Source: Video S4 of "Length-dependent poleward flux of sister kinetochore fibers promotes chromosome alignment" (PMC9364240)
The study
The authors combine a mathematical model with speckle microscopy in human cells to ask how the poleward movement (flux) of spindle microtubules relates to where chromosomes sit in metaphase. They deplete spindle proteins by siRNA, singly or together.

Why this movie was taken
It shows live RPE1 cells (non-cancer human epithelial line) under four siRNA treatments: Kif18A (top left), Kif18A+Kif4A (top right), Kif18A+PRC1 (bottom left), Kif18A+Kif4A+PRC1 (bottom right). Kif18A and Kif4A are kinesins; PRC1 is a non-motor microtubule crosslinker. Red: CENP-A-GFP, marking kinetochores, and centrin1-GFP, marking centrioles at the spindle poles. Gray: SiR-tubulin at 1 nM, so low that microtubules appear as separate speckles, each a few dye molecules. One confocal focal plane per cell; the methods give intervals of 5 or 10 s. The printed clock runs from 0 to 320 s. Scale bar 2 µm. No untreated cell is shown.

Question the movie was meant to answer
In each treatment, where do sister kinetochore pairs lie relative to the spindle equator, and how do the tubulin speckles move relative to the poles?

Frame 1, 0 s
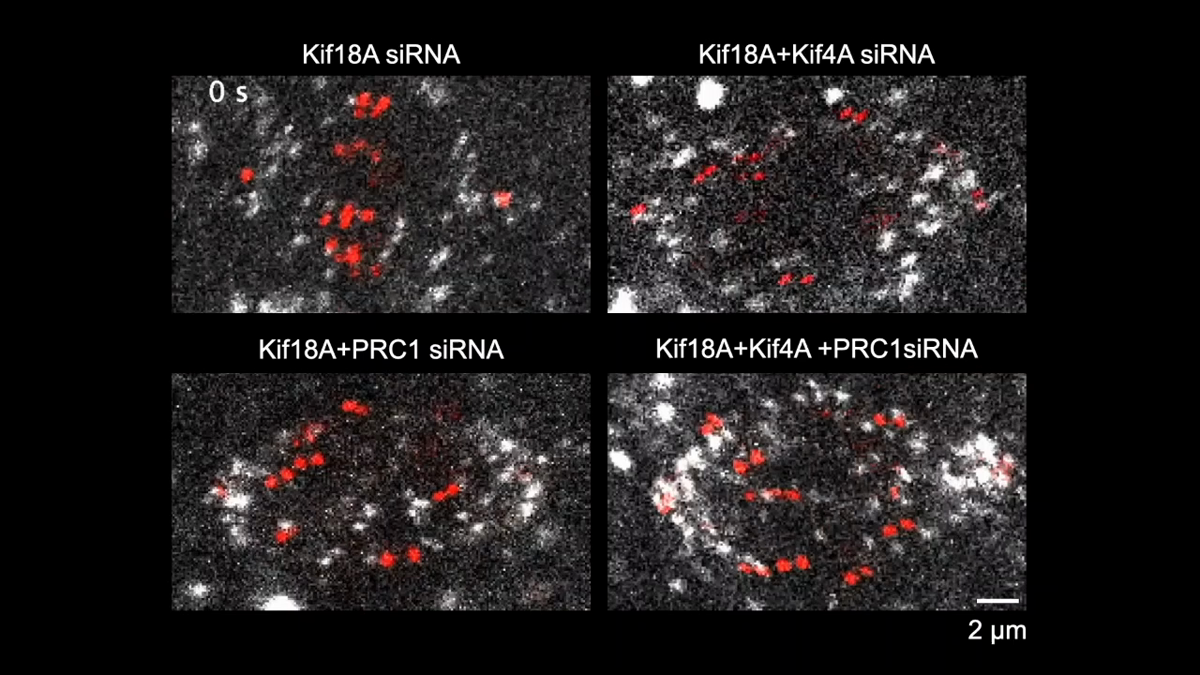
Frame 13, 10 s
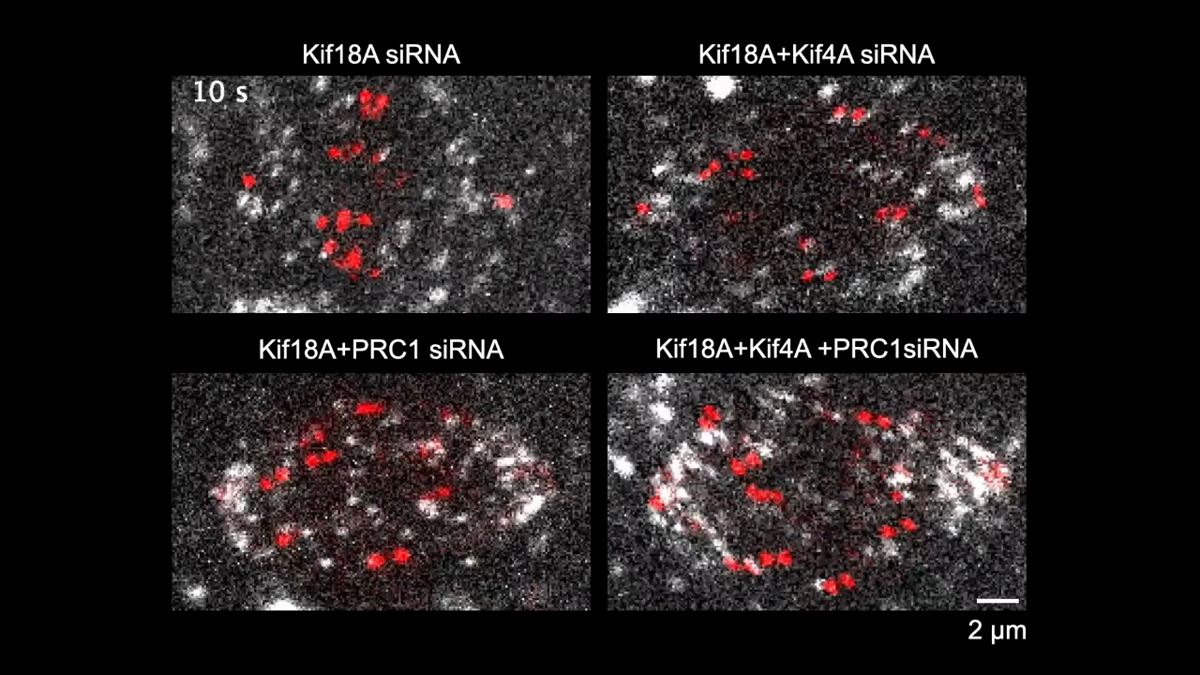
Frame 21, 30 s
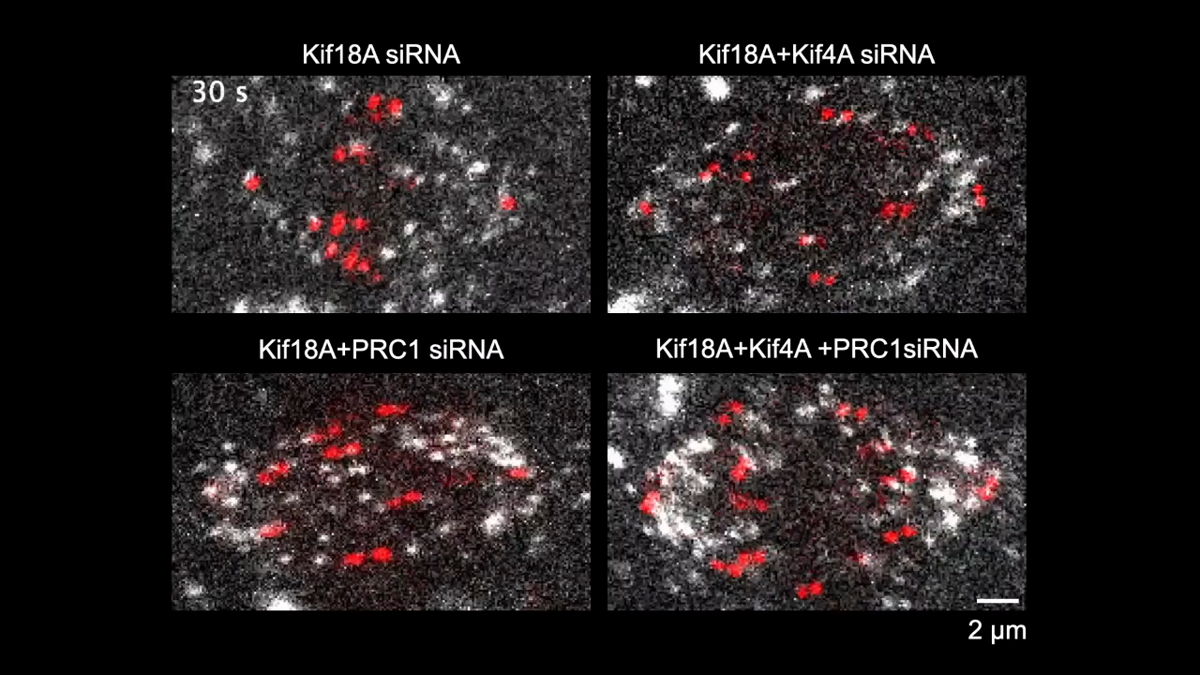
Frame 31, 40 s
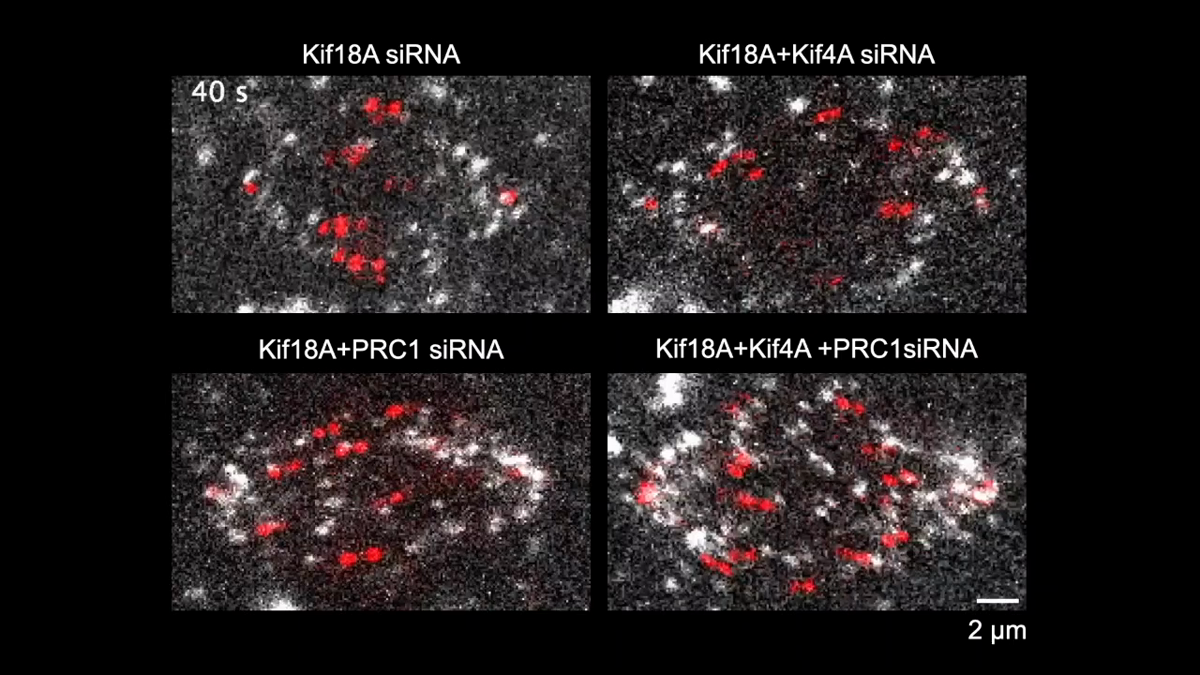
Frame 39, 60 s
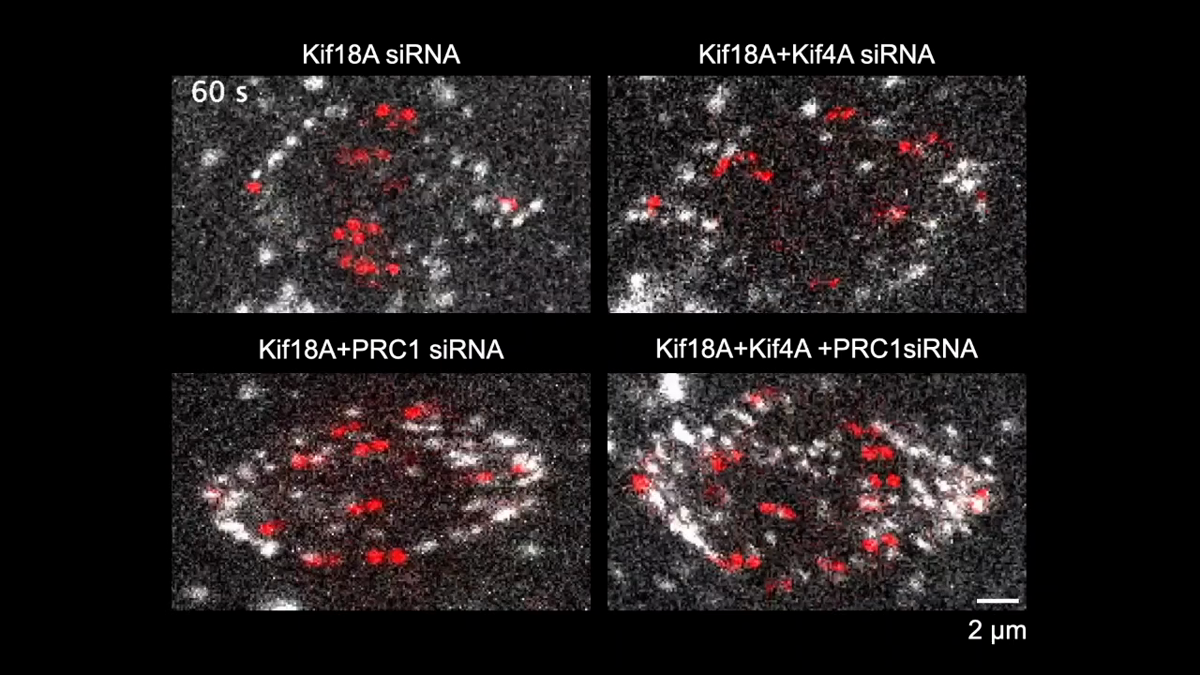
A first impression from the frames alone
Scattered chromosomes without visibly slower speckle drift: flux and centring may come apart. Seen/measured in the notes: averaged speckle drift is poleward in every cell, about 0.4 µm/min in the well-centred Kif18A-only cell and nominally 0.7-1.2 µm/min, least certain, in the badly scattered Kif18A+PRC1 cell. If real, the order is opposite to a simple 'slower flux, worse centring' rule. Inference: what may matter is the difference in flux between bridging and kinetochore fibres, or overlap geometry, rather than average flux. Caveats: single speckles could not be followed, speckle classes are mixed, there is one cell per treatment, poles are uncertain in the PRC1 cell, and cells acquired at 5 or 10 s intervals share one printed clock.

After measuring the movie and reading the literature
Scattered chromosomes without slower tubulin drift; mislabelled panel suspected
In 3 of 3 cells with scattered chromosomes, spindle tubulin drifts toward the poles no more slowly than in the one tidy cell, which the paper already reports from many cells; and that tidy "Kif18A siRNA" cell is the same cell that Figure 4A prints as "Untreated".

What could not be shown comes first. The test that would settle the first reader's idea, following single speckles by fibre class and relating the flux ratio to chromosome offset, cannot be run on this copy: my tracker failed on synthetic data. The averaged drift I used instead also misplaces one reference cell, Ndc80, which reads below untreated although the paper finds it faster.

What is seen: tubulin drifts poleward in 4 of 4 cells. The tidy cell reads 0.35±0.10 µm/min; the 3 scattered cells read 0.49-0.59, and 0.57-0.72 against 0.46 near the equator. The scattered cell is higher in 12 of 12 comparisons, but only 4 of 12 reach two combined SD, and these are one cell per treatment. The order survives averaging with reversed time, and holds in 6 of 6 split-half comparisons, two of them by only 0.02. So "not slower" is likely for these three cells; "faster" is a trend. Kinetochores lie on average 0.95 µm from the equator in the tidy cell and 2.4-2.9 µm in the others.

This is the paper's own result. Table 1 gives flux of 1.27 µm/min untreated, 1.68 with Kif18A depletion and 1.59-1.91 in the co-depletions, with kinetochore distance rising from 0.98 to 3.20 µm. Figure S5 shows k-fibre and bridging flux not distinguishable in these treatments. Figure 4D relates distance to the flux ratio, Figure S7A to k-fibre flux, and Figure 5C relates k-fibre flux to overlap length. The reader's inference about a flux difference or overlap geometry is therefore the authors' thesis; its causal part is their inference and untested here. "Flux and centring come apart" is too wide: the paper finds k-fibre flux and misalignment positively related, with Kif4A depletion as an exception. PMC7924949 had already proposed overlap-dependent centring.

One panel needs care. The "Kif18A siRNA" cell at 90 s is the "Untreated" cell of Figure 4A: 16 of 16 kinetochore and pole marks and 13 of 16 speckles match, while mirrored marks reach at most 0.50 and 0.44. The matcher also finds the Kif18A+Kif4A frame, 15 of 15, but no frame for the other three figure panels. Which label is wrong is not shown. Spindle length, tight plate and drift lean towards an untreated cell (about 70%), but single cells overlap. The reader's contrast is then probably untreated against co-depletions. The authors' files would settle it. As biology, nothing is left as new.

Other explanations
1. Figure label wrong, movie right (a mildly affected Kif18A cell): not excluded; about 30%. Cannot be tested without the original files. 
2. Wrong frame interval: a scattered panel at 5 s would be twice as fast, strengthening the order; only a Kif18A panel at 5 s (then 0.7) would erase it. Against: that panel changes with the 10 s clock. About 10%. Not testable for the other panels. 
3. Speckle mix: fewer static or unclassed speckles in scattered cells would raise mean drift with no faster microtubules. For: 30% static speckles roughly halve synthetic drift, and Ndc80 reads low. Against as sole cause in the paper: k-fibre speckles alone are faster (Table 1, Fig S5). In this movie untested; may explain much of the contrast (about 35%). 
4. Whole-spindle drift or pole error: cancelled by the left-right difference; zero-velocity control passes. A changing spindle length would not cancel and is poorly measured in the +PRC1 cell. About 5%. 
5. Chance between single cells: with n = 1 per treatment, about 20% from this movie alone.

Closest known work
PMC9364240 (source, opened): the same finding from 16-68 cells per treatment in this comparison, with speckles classed by fibre. Nothing biological is left as new. PMC7924949 (opened by passages): acute PRC1 removal lengthens bridging overlaps and misaligns kinetochores, with overlap-length-dependent centring proposed; same geometry idea, no fibre-class speckle flux in the passages read. PMC12478053, PMC13121783, PMC8098747: abstract openings only; flux and spindle-length or error-correction models, and anaphase elongation motors; no test of flux against centring in what I saw. Steblyanko et al. 2020, cited by the source for flux rates, was not found or opened.

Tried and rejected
Full-resolution correlation at lag 3 was too noisy. First calibration script returned nothing, probably timed out. Single-speckle tracking failed its synthetic test. Speckles were not classed as bridging or k-fibre: not reliable on this compressed copy, so the decisive test (flux ratio per cell against offset) was not run. Scale of the CENP-E and Ndc80 panels is approximate (perhaps 10% off), too little to explain the low Ndc80 reading. Fig 4A Kif18A+PRC1 and triple matched no frame, so the identity of those two panels is untested. Figure landmarks were read by eye because the image was not in the sandbox, and after I had suspected the match; the mirrored control guards against chance, not against my choice of marks.

